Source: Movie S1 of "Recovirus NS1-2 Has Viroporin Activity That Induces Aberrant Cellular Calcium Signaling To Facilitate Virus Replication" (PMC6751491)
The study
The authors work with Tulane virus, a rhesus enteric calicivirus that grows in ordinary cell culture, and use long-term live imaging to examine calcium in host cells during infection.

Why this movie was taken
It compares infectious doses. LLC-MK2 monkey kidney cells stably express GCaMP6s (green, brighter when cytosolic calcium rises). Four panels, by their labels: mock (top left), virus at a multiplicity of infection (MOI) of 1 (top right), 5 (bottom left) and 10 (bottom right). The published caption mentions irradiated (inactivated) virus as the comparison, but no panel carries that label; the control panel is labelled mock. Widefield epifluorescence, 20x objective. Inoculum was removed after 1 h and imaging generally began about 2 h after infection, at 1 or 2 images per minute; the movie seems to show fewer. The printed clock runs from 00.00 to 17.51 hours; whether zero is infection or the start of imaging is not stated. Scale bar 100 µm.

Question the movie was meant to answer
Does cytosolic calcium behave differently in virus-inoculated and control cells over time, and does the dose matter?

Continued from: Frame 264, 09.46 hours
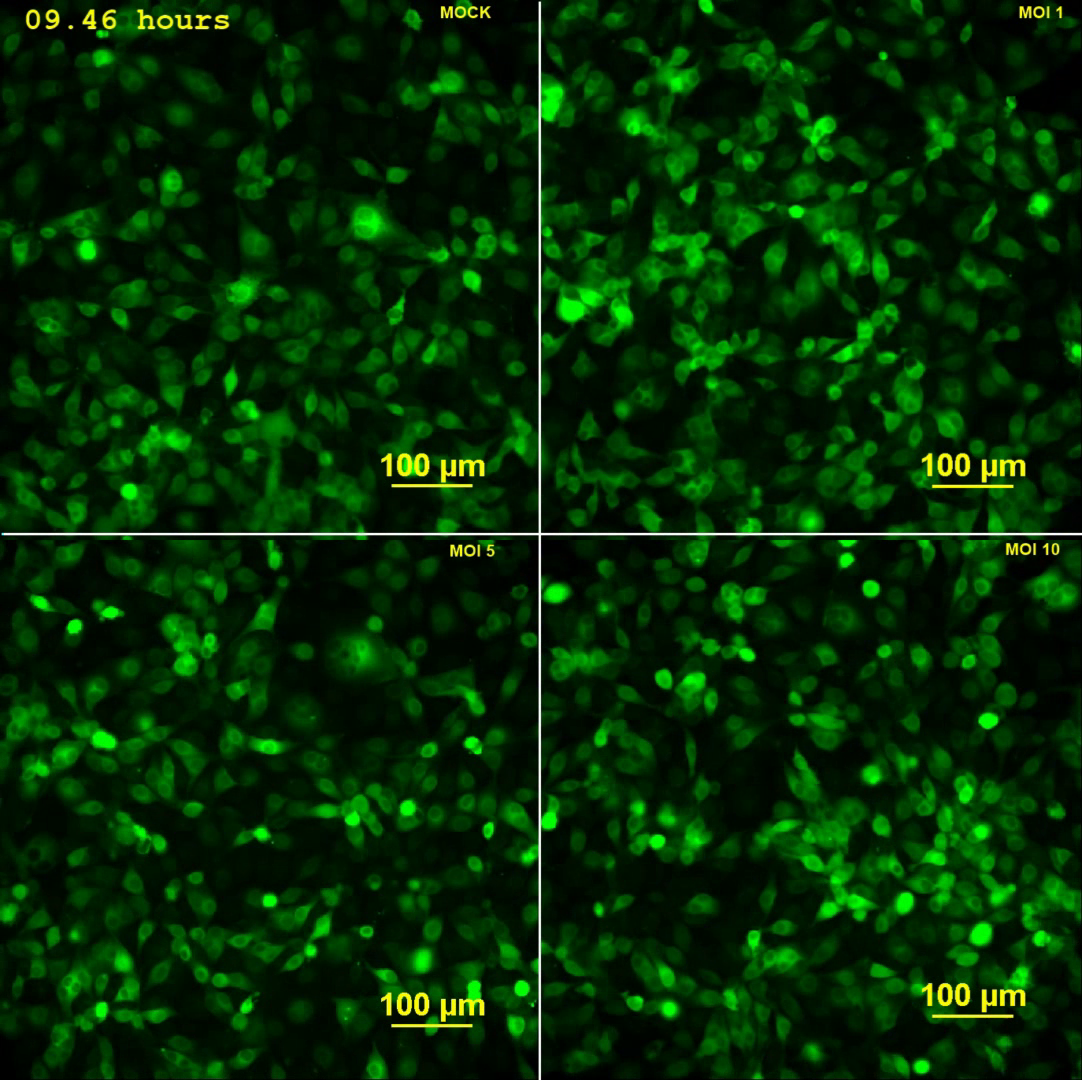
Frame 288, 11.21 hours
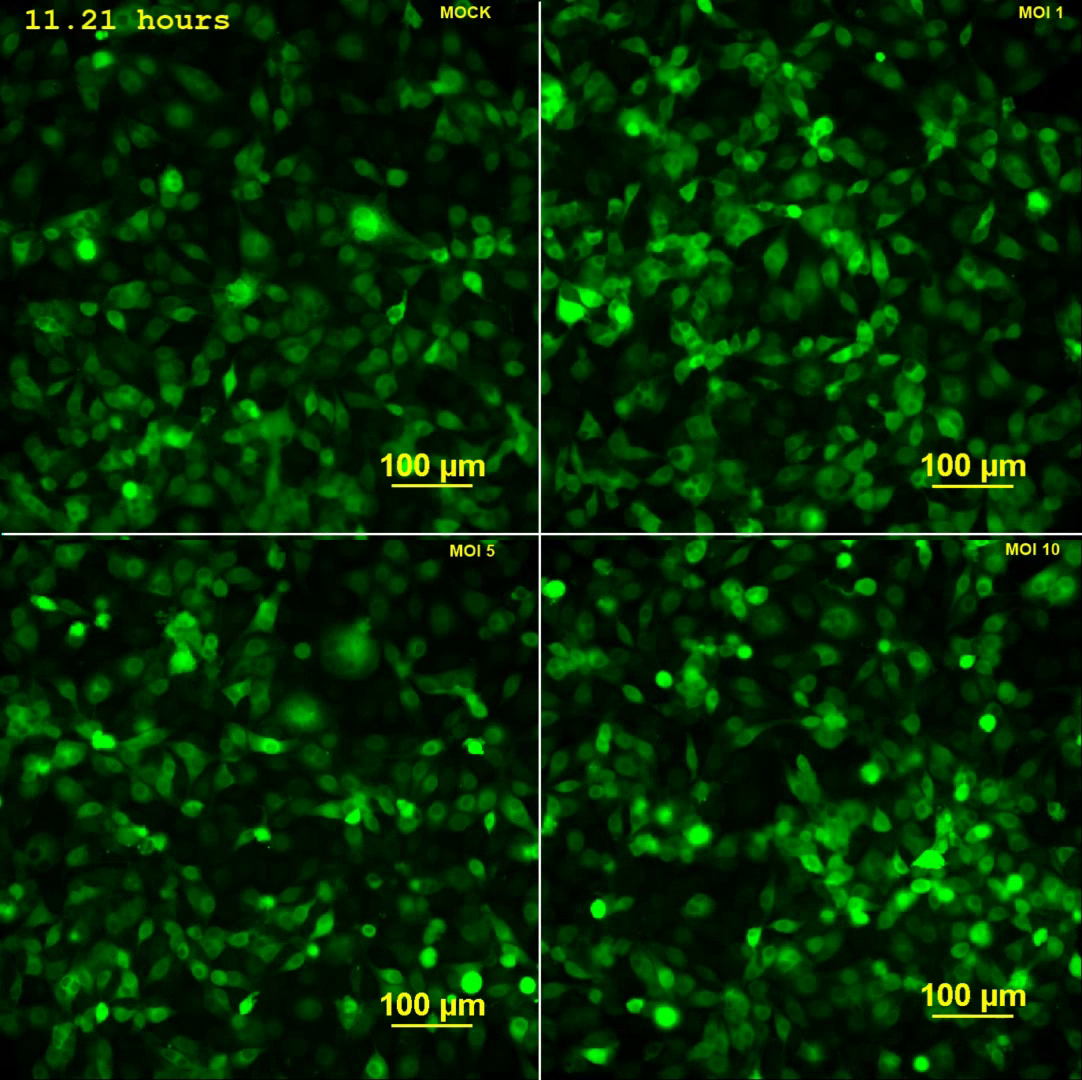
High calcium is now followed by visible damage in some cells at the two higher doses. At MOI 5, a cluster in the upper left brightens by 9.81 hours, peaks around 10.16 to 10.51, then dims as its outline turns ragged, consistent with blebbing and perhaps sensor leaking through a failing membrane. The large spread cell brightens roughly threefold to a peak at 9.81 and then falls by about a quarter while still flat; only by 11.21 has it become a smooth, rounded haze. Its large neighbour repeats the sequence, rising by 9.81, peaking at 10.51 and partly fading. In both, calcium therefore rises and begins to be cleared before the cell rounds up.

At MOI 10, a broad, angular cell in the crowded patch brightens by 10.16 and stays bright for about an hour, which favours sustained leak or entry outpacing the pumps. The two compact cells nearby have dimmed, from calcium clearance or sensor loss. A rounded cell near the upper edge trails a thin strand, probably a retraction fibre.

Mock and MOI 1 show no abrupt brightening in this interval, against about ten at MOI 10 and six at MOI 5. This supports a high-dose effect, with at most a modest difference between MOI 5 and 10 so far.

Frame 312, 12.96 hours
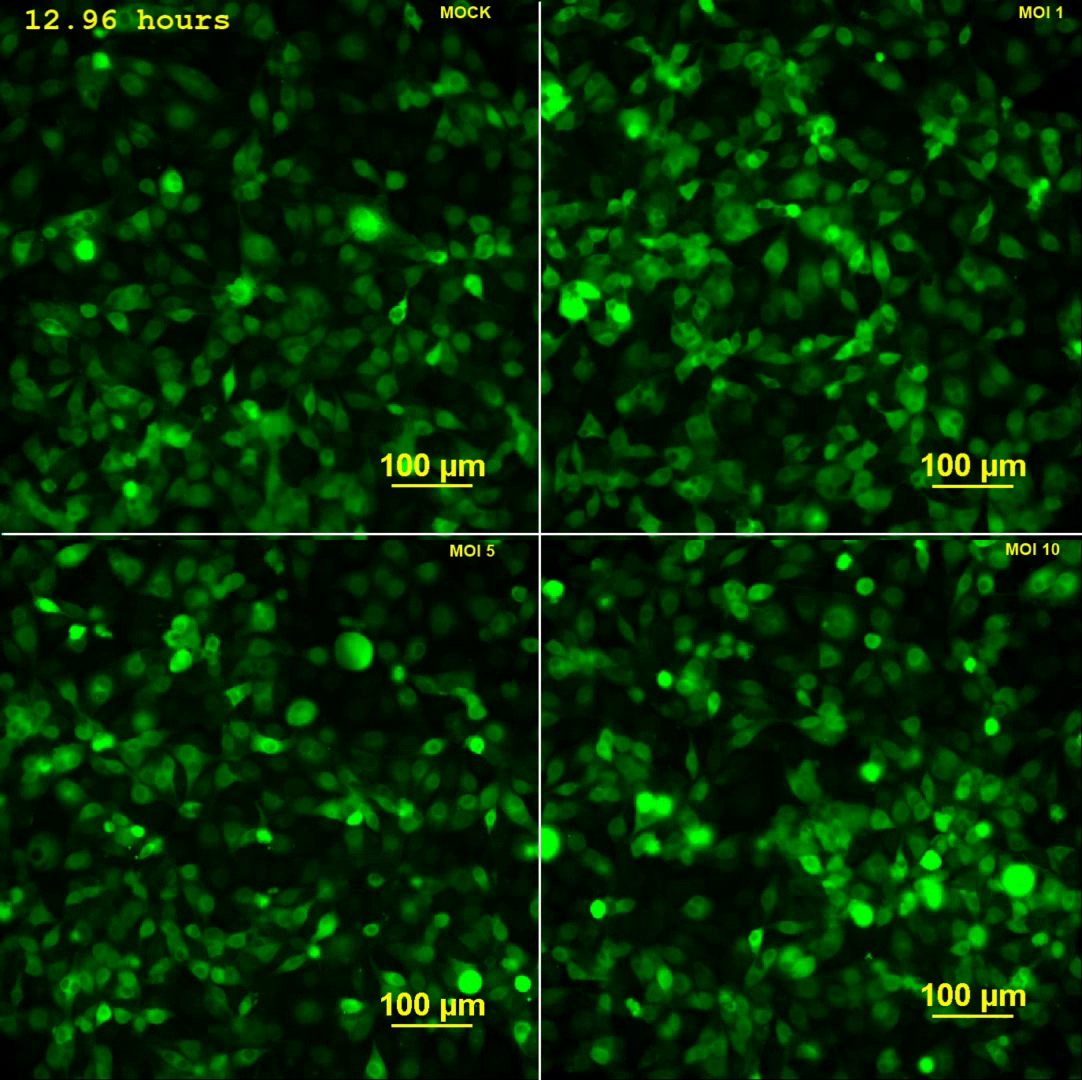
Calcium failure at the two higher doses is ending in a change of cell shape. At MOI 10, a cell at the right of the crowded patch, bright since about 10.5 hours, widens from roughly 28 to 39 µm in one image step at 11.56, then to about 45 µm, and stays intense through 12.96. Influx or leak probably exceeds its pumps for over two hours while volume control fails, although saturation exaggerates its size and two lobes at 11.56 leave room for two merged cells. The broad, angular cell contracts into a compact oval while still bright. Others rise later, including one at the left margin by 12.61 and a pair in the early group by 12.96, so onset remains staggered.

At MOI 5, the two hazy cells now appear as smooth, sharply bounded spheres, the larger about 45 to 50 µm across. Both were wider when spread, and the larger narrows through this interval, so they are pulling in and losing their attachment rather than visibly swelling. The retained sensor means their membranes are not yet freely leaky.

At MOI 1, a bright clump near the right edge grows more ragged, though it was already lobed at 2.45 hours, and one cell in the left cluster rounds up. Mock is little changed.

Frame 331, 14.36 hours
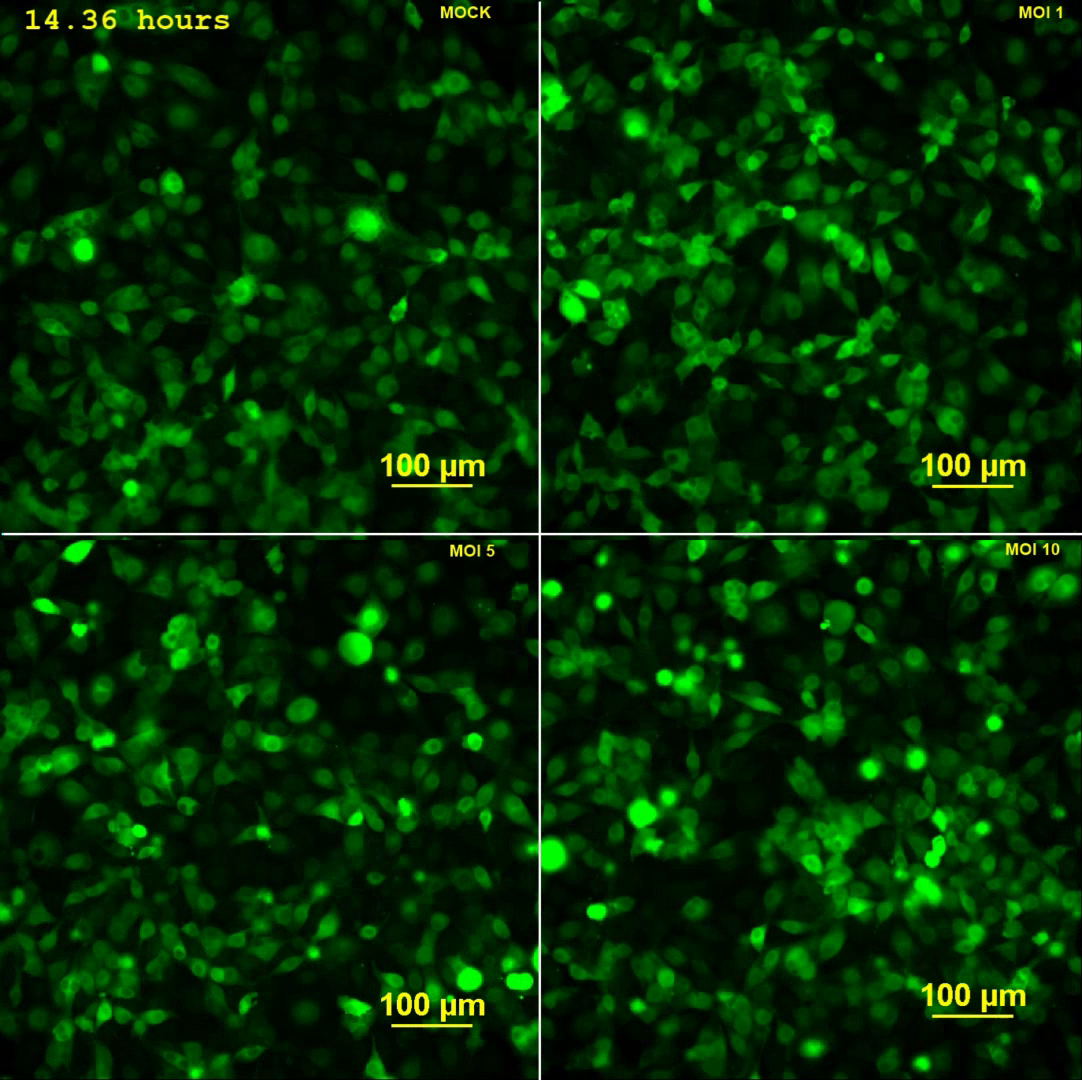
Cells at the two higher doses are now being lost as well as recruited. At MOI 10, the large, intensely bright round cell at the right of the crowded patch is gone by 13.31 hours, without the slow dimming that pumping calcium out would give. It probably detached or ruptured, and the movie cannot say which. A different bright oval, at the lower edge of the patch, fades over the next hour, by clearance or sensor leakage. The compact oval that was once broad and angular persists instead, and by 14.01 a dim cell touching it lights up, so the two form a lobed chain. In the early group, one of the bright pair enlarges and rounds while the other shrinks and dims. Near the upper edge, a large hazy cell gathers into a smooth disc by 14.01 with intense small bodies at its rim, possibly fragments.

New cells still enter high calcium: one above the patch at MOI 10 by 14.01 and, at MOI 5, an elongated cell at the upper edge by 13.31 and one beside the large sphere by 14.01. That sphere goes on contracting, to about 40 µm, and brightening, so its membrane still holds the sensor.

At MOI 1, a cell in the left cluster dims and becomes mottled and ragged, a sparse sign of damage. Mock gains no comparable response.

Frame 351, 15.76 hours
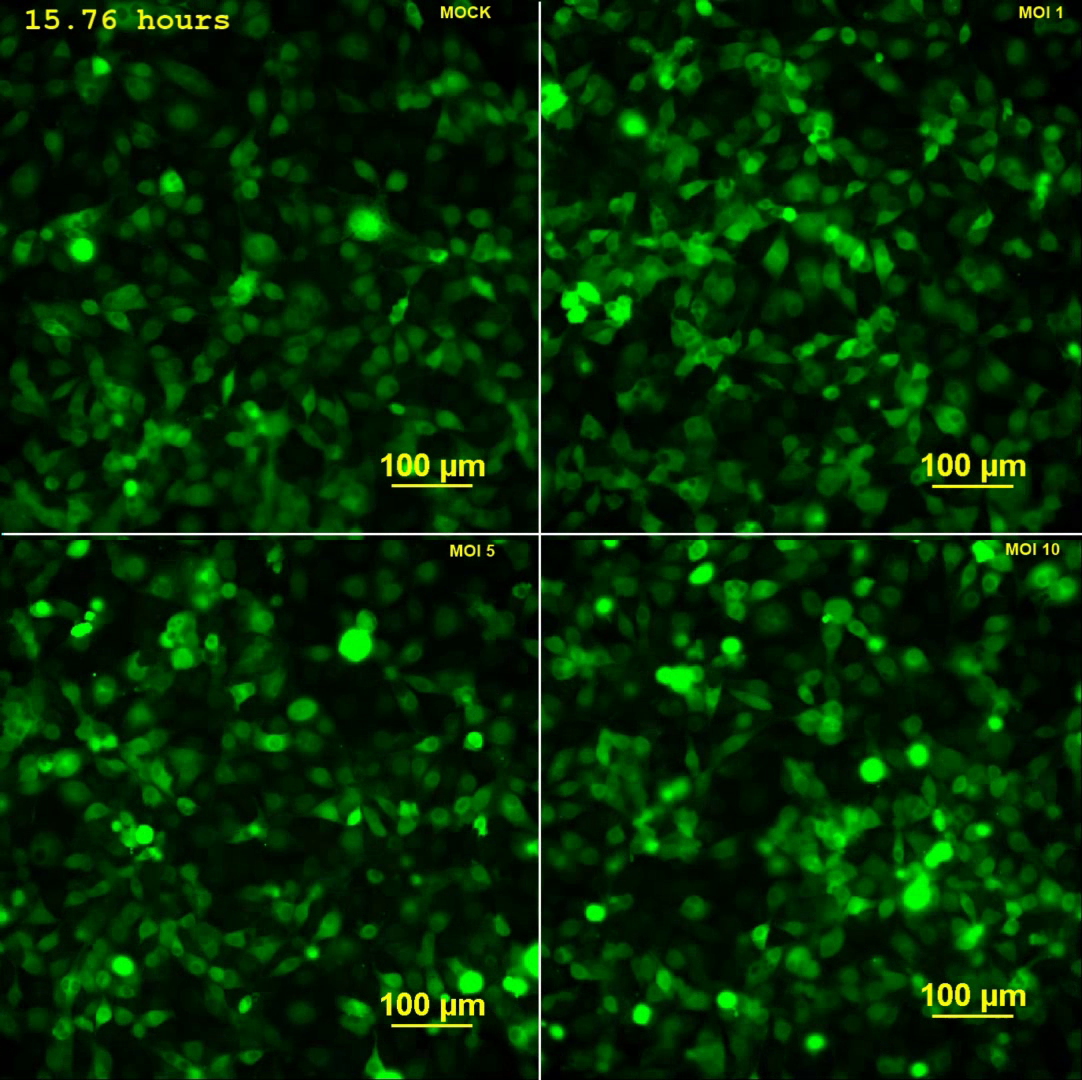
At MOI 10, more cells are reaching the end of the sequence from high calcium through enlargement to loss. The large round cell in the early group is gone by 15.06 hours and the sphere at the left margin by 15.76. Both were intensely bright one image earlier, so detachment or rupture fits better than calcium clearance. They had been bright for roughly two to three hours, suggesting that these cells survive prolonged overload until attachment or the membrane fails.

Recruitment continues: an upper-left cluster becomes intense at 15.06 and stays so, and by 15.76 a cell at the lower right of the crowded patch is intensely bright and rounded, with others near the upper and lower edges. At MOI 5, a round cell brightens and enlarges at lower left, and in the upper left a lobed bright cell separates into compact bodies, probably fragments, beside a brightening round neighbour. The large sphere there is brightening again. Between 12.96 and 15.76 hours abrupt local brightenings number about 36 at MOI 10 and 21 at MOI 5, against one each at MOI 1 and mock.

At MOI 1, a cell in the left cluster breaks into lobes by 15.41 and its ragged neighbour brightens. This adds to the case for sparse damage, though that cluster was bright from the start. Mock barely changes, and its long-lived bright cells survive, so brightness alone does not predict death.

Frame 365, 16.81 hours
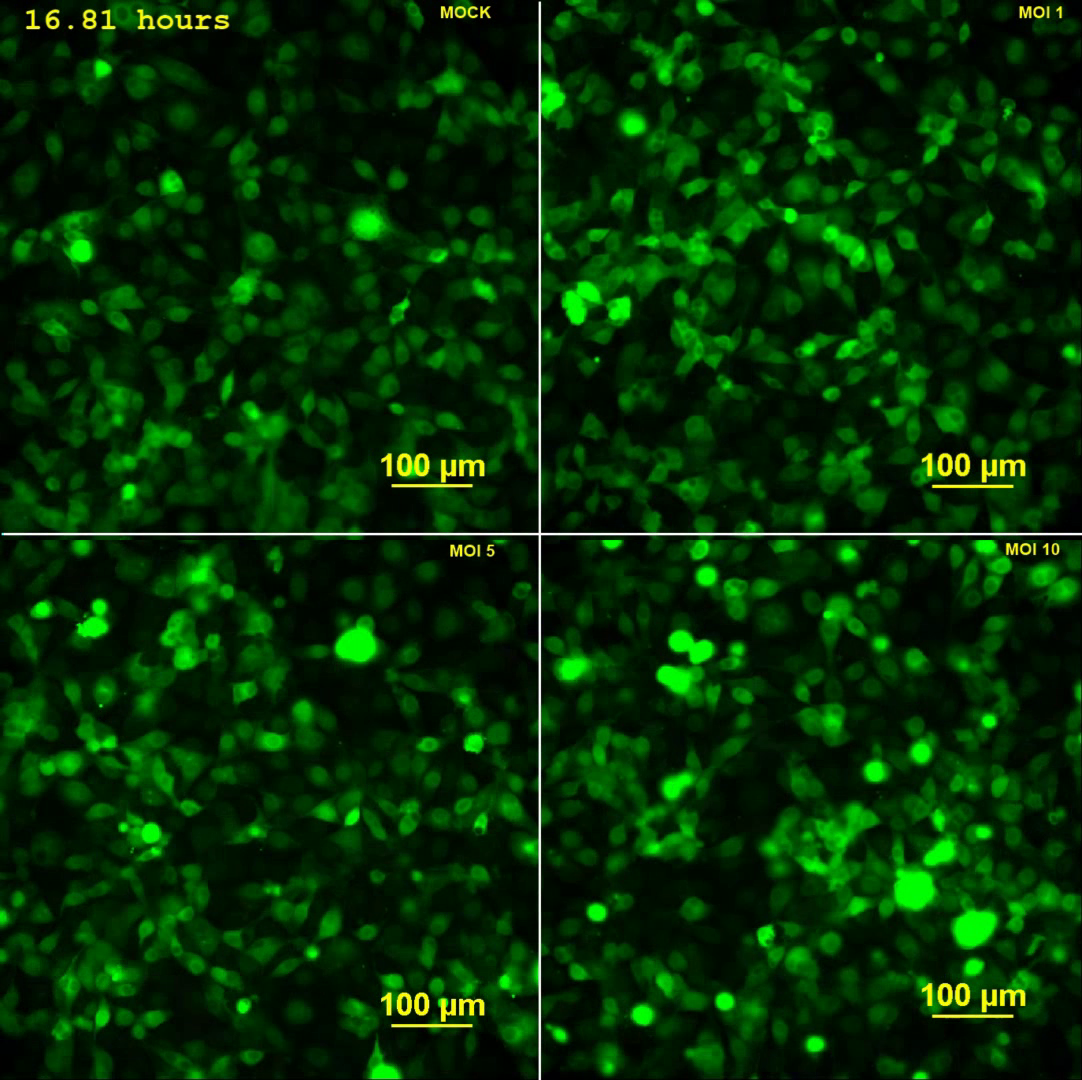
At MOI 10, individual cells can pass from modest calcium to severe overload within one imaging step. The bright cell at the lower right of the crowded patch balloons by 16.11 hours, and an irregular, less bright neighbour becomes large and intense at the same time. Both then hold near 50 µm through 16.81, so the transition is fast and the overloaded state lasts. Calcium entry probably overwhelms the pumps as volume control fails, although saturated glare exaggerates their size. Two rounded cells just above the upper-left bright cluster and one at the left also brighten, while an irregular cell below the patch hollows and turns ragged.

Loss is prominent at MOI 5. The lower-left round cell shrinks at 16.11, is bright again at 16.46 and breaks into ragged pieces by 16.81, a death that can be seen rather than inferred. At the lower right, a round cell that had been intense since about 10 hours and a larger one at the margin vanish between 16.46 and 16.81, probably through detachment or rupture. The large sphere persists and brightens to saturation, its outline bulging.

MOI 1 and mock are nearly unchanged; the small ragged cell at the upper right of MOI 1 has looked that way since about 9.5 hours. The contrast with mock remains strong, but loss of bright cells makes counts at one time a poor measure of dose.

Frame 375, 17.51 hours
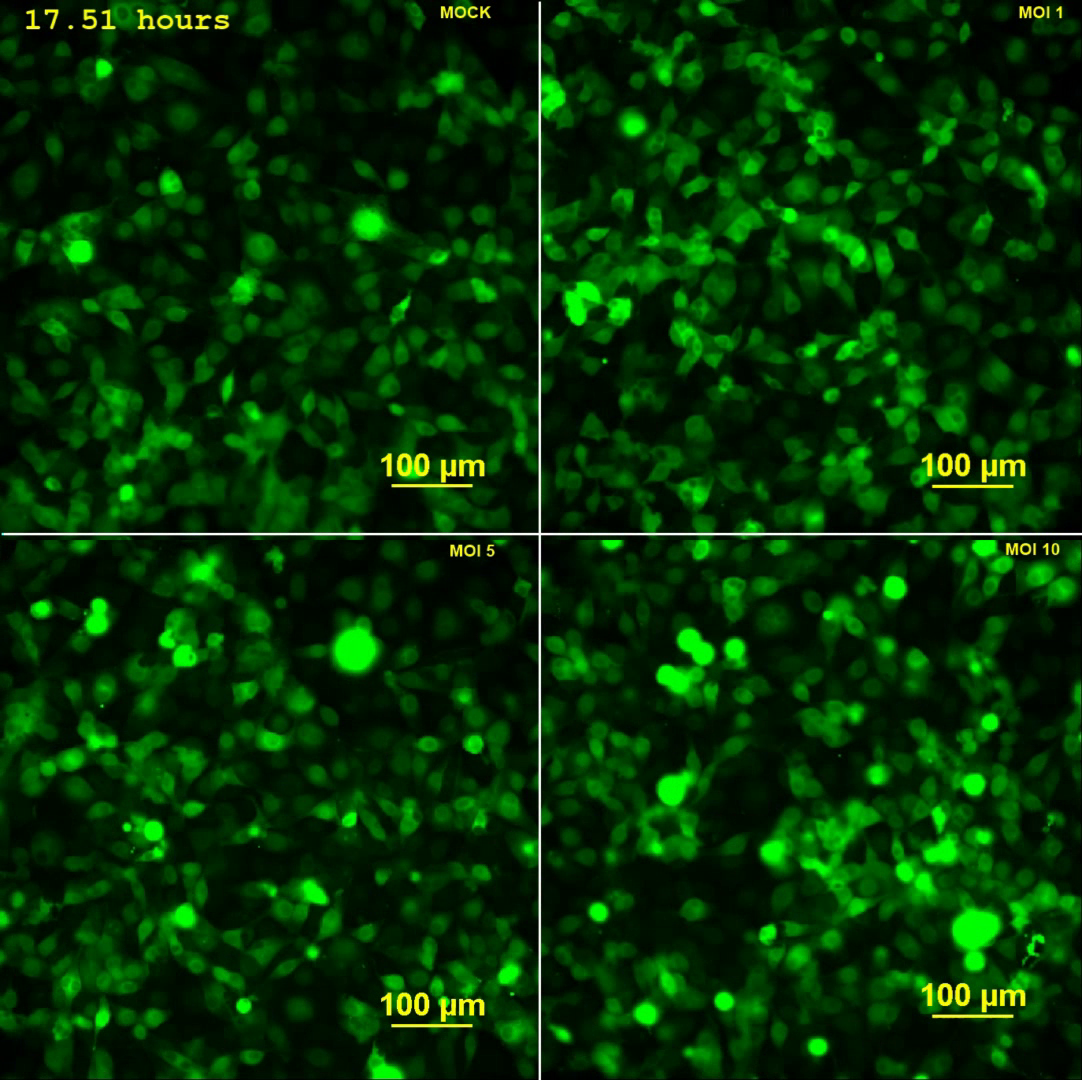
At MOI 10, calcium overload is still starting in some cells while it ends in others. One of the two ballooned cells at the crowded patch is intense at 17.16 hours and gone by 17.51, so it lasted about an hour after swelling before it probably ruptured or detached. Smaller bright cells now show where it lay, either uncovered or newly responding. Its swollen neighbour persists, while a cell at the right breaks into ragged pieces. The bright cell at the left dims by 17.16 after about an hour, so loss of signal need not be sudden. Meanwhile, rounded cells near the upper edge, beside the upper-left cluster and above the patch brighten by 17.16, and one in the early group enlarges.

At MOI 5, separate cells also brighten, and the large sphere becomes rounder and wider. MOI 1 and mock barely change.

The movie therefore ends with asynchronous calcium dysregulation and death at the higher doses, only sparse damage at MOI 1 and no comparable response in mock. Over the whole run abrupt local brightenings total about 110 at MOI 10, 57 at MOI 5, 15 at MOI 1 and 9 in mock, from similar cell numbers, so the response looks graded, though each dose is one field and MOI 1 hardly exceeds mock. Many cells still look near baseline. Viral calcium leak is a plausible cause, but without an inactivated-virus panel the movie cannot show that replication is required.

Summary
LLC-MK2 cells keep cytosolic calcium low by pumping it out of the cell and into the ER, and GCaMP6s brightens when release or entry outruns those pumps. For about the first 4 hours the mock and inoculated populations looked alike, sharing a small early rise. From about 4.5 hours scattered MOI 10 cells turned intense, and MOI 5 cells followed from 6.66 to 7.71. Onset was staggered cell by cell without waves, and some cells dimmed again, so clearance still worked in them. From about 9.8 hours high signal was increasingly followed by contraction, ragged outlines or rounding, and some MOI 10 cells enlarged to near 50 µm. From 13.31 hours intensely bright round cells began to vanish, probably by detachment or rupture, while new cells brightened until 17.51. MOI 1 showed only sparse damage and mock changed little. A delay of hours fits viral proteins accumulating and opening a calcium leak; Tulane virus NS1-2 is an ER viroporin [PMC12172428], but this movie does not show the source of the calcium.

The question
Largely answered for this pair of fields. Calcium signal does behave differently: at 9.46, 14.36 and 17.51 hours MOI 5 and 10 hold many more newly bright or rounded cells than mock, although at 00.00 all four populations were similar. Dose matters: abrupt local brightenings total about 110 at MOI 10, 57 at MOI 5, 15 at MOI 1 and 9 in mock, from similar numbers of cells, and MOI 10 also started first. MOI 1 is barely above mock. Counts at a single time understate this because bright cells are lost. Each condition is one field, rounding, movement and sensor level also affect brightness, and images 21 minutes apart miss brief spikes. In another movie of this study, removing and buffering calcium (0 Ca/BAPTA) left infected cells as quiet as mock, so the bright signal does depend on calcium. With no inactivated-virus panel, the need for replication is untested.

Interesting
1. Most MOI 10 cells stay near baseline at 17.51 hours, although random infection should reach nearly all. In the study's antibody-stained field (MOI 5, 12 hours) only about a quarter of nuclei lie in or beside VPg-positive cells, so many cells probably lack productive infection by then. I am confident of the mixed response, less of why. Staining this movie's own field at the end would show whether the quiet cells are uninfected or infected and coping.

2. Two large, flat MOI 5 cells brighten threefold or more and then dim over about two hours, peaking at 9.81 and 10.51, before they round up. Shape cannot explain a rise in a flat cell, so calcium probably rises and is partly cleared before the cell collapses. Confidence is fairly high for the order, lower for the cause, because sensor leakage could dim them. Faster imaging with a calcium-insensitive reference protein, plus blockers of ER release or surface entry, would test it.

3. Rounded cells end in different ways. The large MOI 5 sphere keeps its sensor for over 5 hours, contracting to about 40 µm by 15 hours and then brightening and widening again, whereas several MOI 10 cells enlarge and vanish within one to three hours, and one MOI 5 cell breaks into pieces. This suggests more than one death route, perhaps oncosis-like rupture and fragmentation. I am fairly sure of the sequences, less of the pathway. A membrane-impermeant DNA dye and a caspase reporter, with imaging of floating cells, would distinguish them.

